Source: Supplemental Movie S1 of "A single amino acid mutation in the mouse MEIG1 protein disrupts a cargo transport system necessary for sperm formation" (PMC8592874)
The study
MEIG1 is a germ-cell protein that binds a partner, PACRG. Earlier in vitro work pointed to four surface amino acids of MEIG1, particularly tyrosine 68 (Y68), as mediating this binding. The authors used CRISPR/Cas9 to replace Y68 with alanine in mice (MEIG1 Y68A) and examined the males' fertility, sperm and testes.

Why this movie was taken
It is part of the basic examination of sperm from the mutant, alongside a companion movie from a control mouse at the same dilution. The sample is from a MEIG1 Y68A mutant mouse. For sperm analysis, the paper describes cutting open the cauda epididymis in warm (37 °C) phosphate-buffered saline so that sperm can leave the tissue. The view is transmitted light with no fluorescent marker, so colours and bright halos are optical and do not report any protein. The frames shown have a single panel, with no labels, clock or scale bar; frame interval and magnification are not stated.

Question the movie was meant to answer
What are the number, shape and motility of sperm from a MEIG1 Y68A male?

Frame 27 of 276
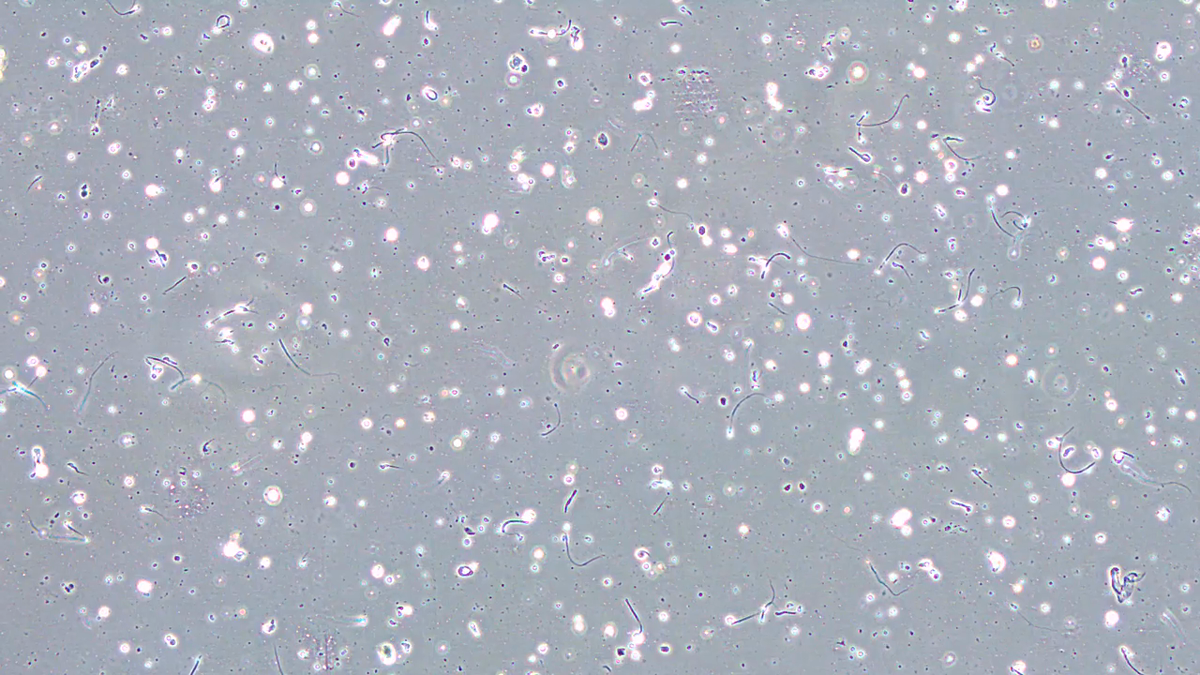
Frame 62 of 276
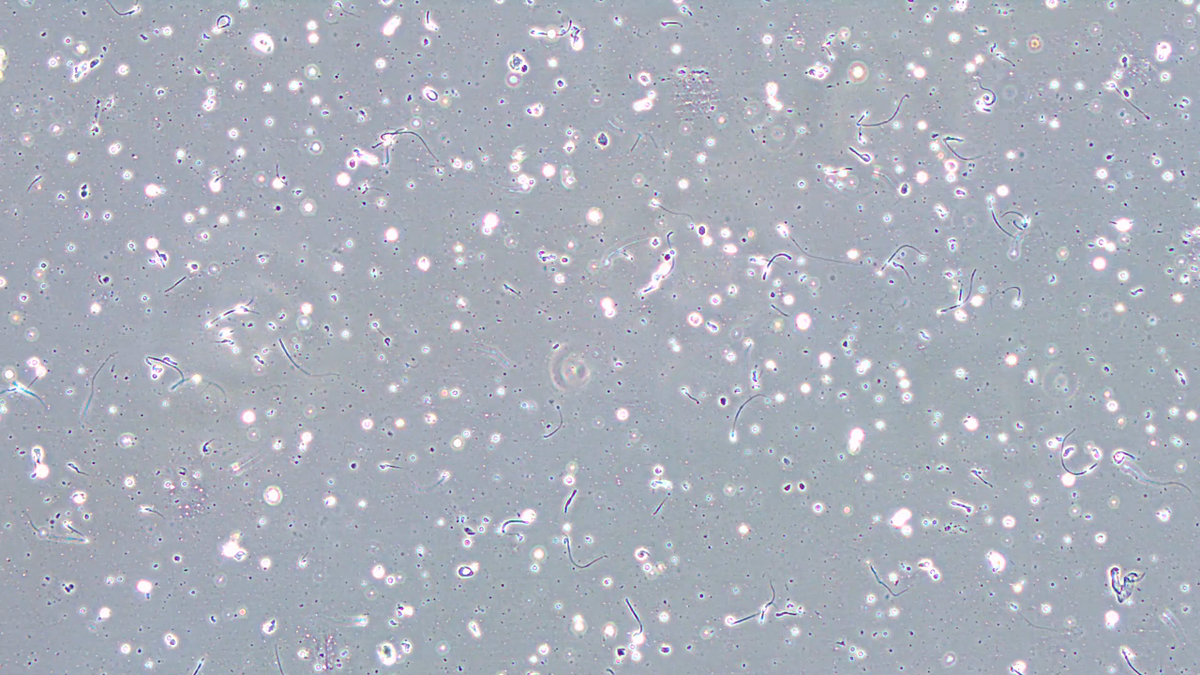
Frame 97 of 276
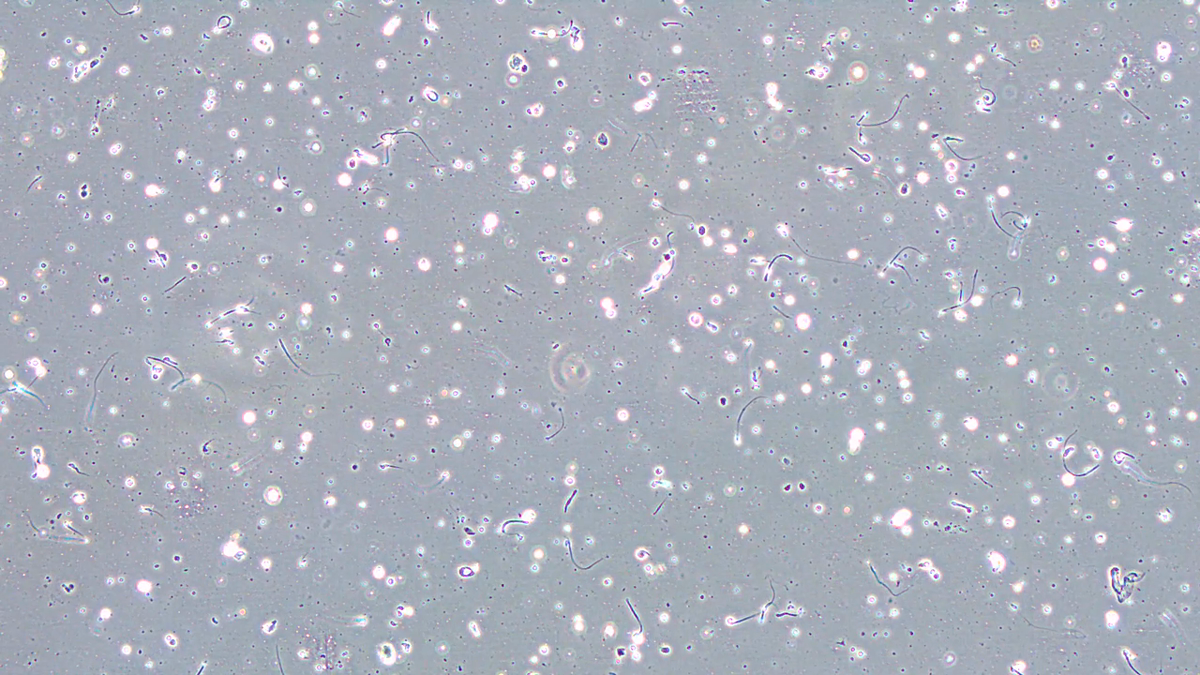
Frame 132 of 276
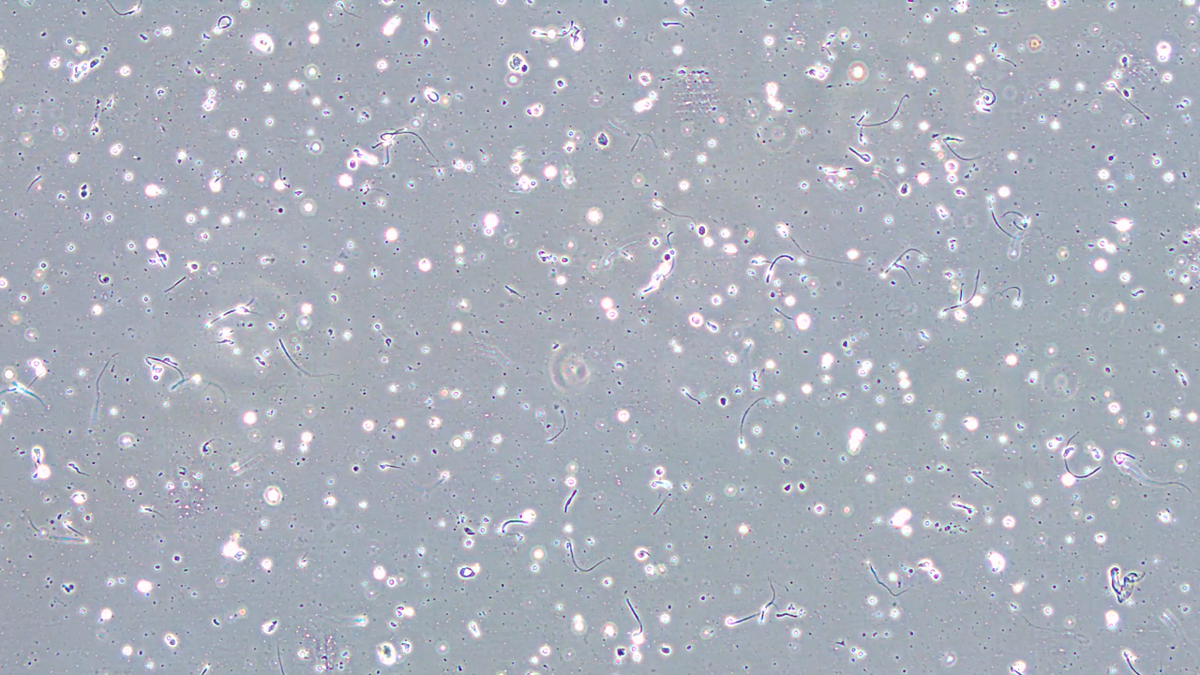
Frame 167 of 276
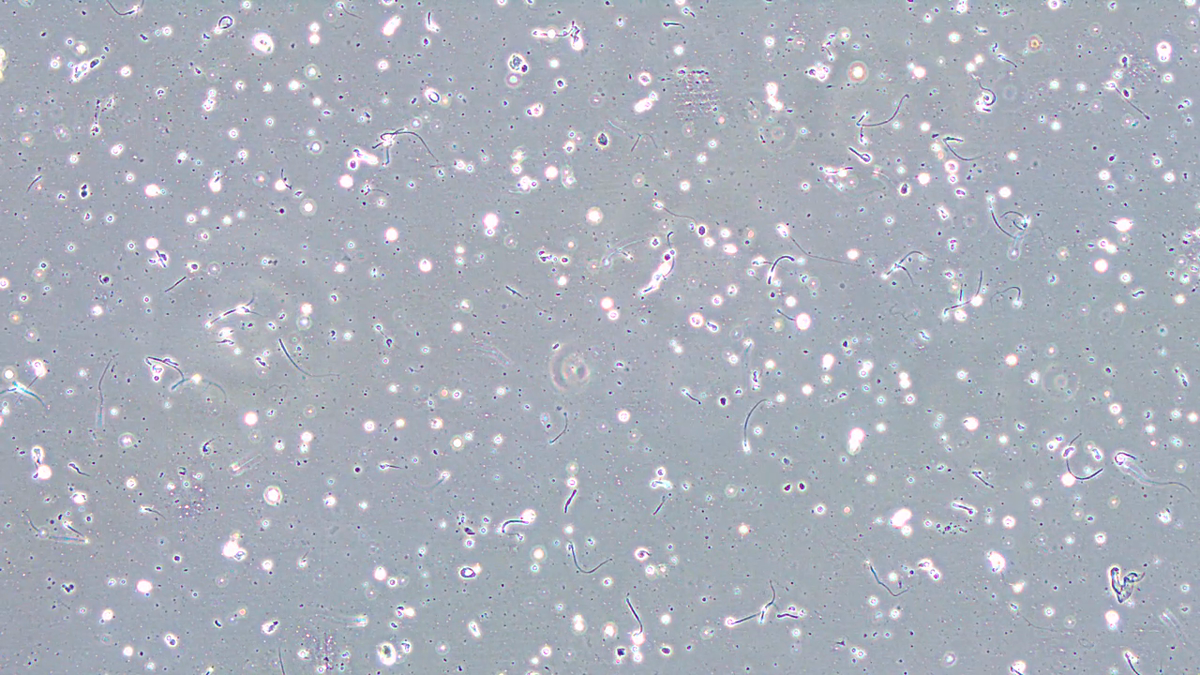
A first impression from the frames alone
A long tail pulls away from the round body that looked like its head. Seen: early on, the upper end of the U-shaped tail lies just below a small bright round body and the two could be read as one cell. The tail then shifts with the flow more than the body does, and the gap visibly widens by the last quarter. The body is therefore probably not this cell's head, and the free end shows no obvious hooked head. The tail may be headless, or may have a slender head this contrast does not resolve. By contrast, the curved sperm keeps its bright end through a much larger sweep, so that attachment looks real. The slow flow thus works as an attachment test that the notes did not use. Headless tails would point to a weak head-tail junction as well as a tail defect (inference).

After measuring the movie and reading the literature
Drifting sperm tail only passed a round body
In one mutant mouse sperm, the tail drifts away from a bright round body that had only lain next to it, and the tail's own end carries a small hooked structure that looks like its real head.

What cannot be tested comes first: this movie has no DNA stain, so whether the hooked end is a true head remains an inference, and no reliable rate of headless tails could be counted.

The claim concerns one tail and one round body in one movie. The first reader saw the gap between them widen and suggested that the tail might be headless. The widening is real. The body moved about 5 px and the tail end about 21 px, and their separation grew smoothly from 10.6 to about 24.7 px in three of four tracker settings. The fourth slid along the shaft, as did my earlier trackers. A nearby body was static, so the stage did not drift. Late in the movie the space between them reaches background grey, with no resolved thread. Most round bodies hardly move: 118 tracked bodies had a median shift of 2.4 px. A long immotile sperm carried past a nearly stationary body explains this, though flow as the cause is inferred.

The tail is probably not bare. A dark hook in a bright halo sits on its upper end in 12 of 12 plotted frames, already at frame 1. Its halo area, 74-81 px, falls within the 66-138 px of 14 hand-picked control sperm ends, whereas two blunt ends measured 17 and 7 px. Against this, the halo is at the low end of the control range, the movies differ in brightness, and a faint strand projects beyond the hook. A folded-back headless tail therefore remains possible.

The paper labels round bodies in mutant cauda epididymis as residual bodies and cytoplasmic droplets (Fig. 3B b) and shows a long mutant tail with a hooked head near loose round bodies (Fig. 2C). The text passages read do not mention headless cauda tails; Fig. 4 and the supplement add no junction count. Mistaking a droplet for a head is a known trap, described for Sun5-null sperm (PMC5634783).

Drift as an attachment test is sensible but weakly supported here: my positive control, the curved sperm, could not be tracked. At least four mutant tails or rods show an end without a visible head, against one noticed in a single control view. These sightings have no denominators, and short malformed tails are already reported, so they do not establish a weak head-tail junction. The finding is a chance pairing in the field of view, and nothing about MEIG1 follows from it.

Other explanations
1) Headless tail with a folded-back end or leftover cytoplasm (about 25%). For: faint strand past the hook, low-end halo, and bent or coiled mutant tails; Sun5-null headless tails carry a droplet on top. Against: hook shape and halo resemble control ends. Needs DNA stain. 2) The body was attached and came off during the movie (about 4%). For: halos touch at frame 1. Against: gap grows smoothly with no jump, and the hook is present at frame 1. 3) An unresolved thin neck still joins them (about 1-2%). For: resolution is low. Against: gap more than doubles and reaches background grey. 4) Drift or tracking error (under 1%). For: several trackers slipped. Against: the gap is plain by eye, 3 of 4 final settings agree, and a nearby body is static.

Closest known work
Nearest: PMC8592874 (opened), same mutant, already shows the round bodies and a hooked head on a long mutant tail; only the movement of this single pair is left, and it carries no new biology. PMC5634783 (opened, passages): Sun5-null headless tails with a round cytoplasmic droplet mistaken for a head; same trap, but there the droplet is on the tail and intact sperm are 0.7%. PMC10185345 (opened, passages): Dnali1 cKO, abnormal heads, short tails, vesicles, retained cytoplasm. PMC4352978 (opened, passages): Meig1/Pacrg deficiency and manchette cargo. PMC10735225 and PMC11643634 (not opened, abstracts only): loss of CFAP52 or CCDC113 combines head-tail detachment and flagellar defects.

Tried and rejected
First script failed on an import. Rounded-template trackers slipped (a check after about frame 217) and their tail endpoints are not used; the line scans in a check used slipped points and are replaced by a check. One of four settings in a check also slid. The curved sperm as a positive control for attachment failed numerically: end-tail separation drifted from 12 to 24 px as the tail template slid; by eye only, its bright end stays on the tail. A headless count was looked into across enlarged mutant views and one control view, but many ends are out of focus, overlapped or under halos, so no rate is given.

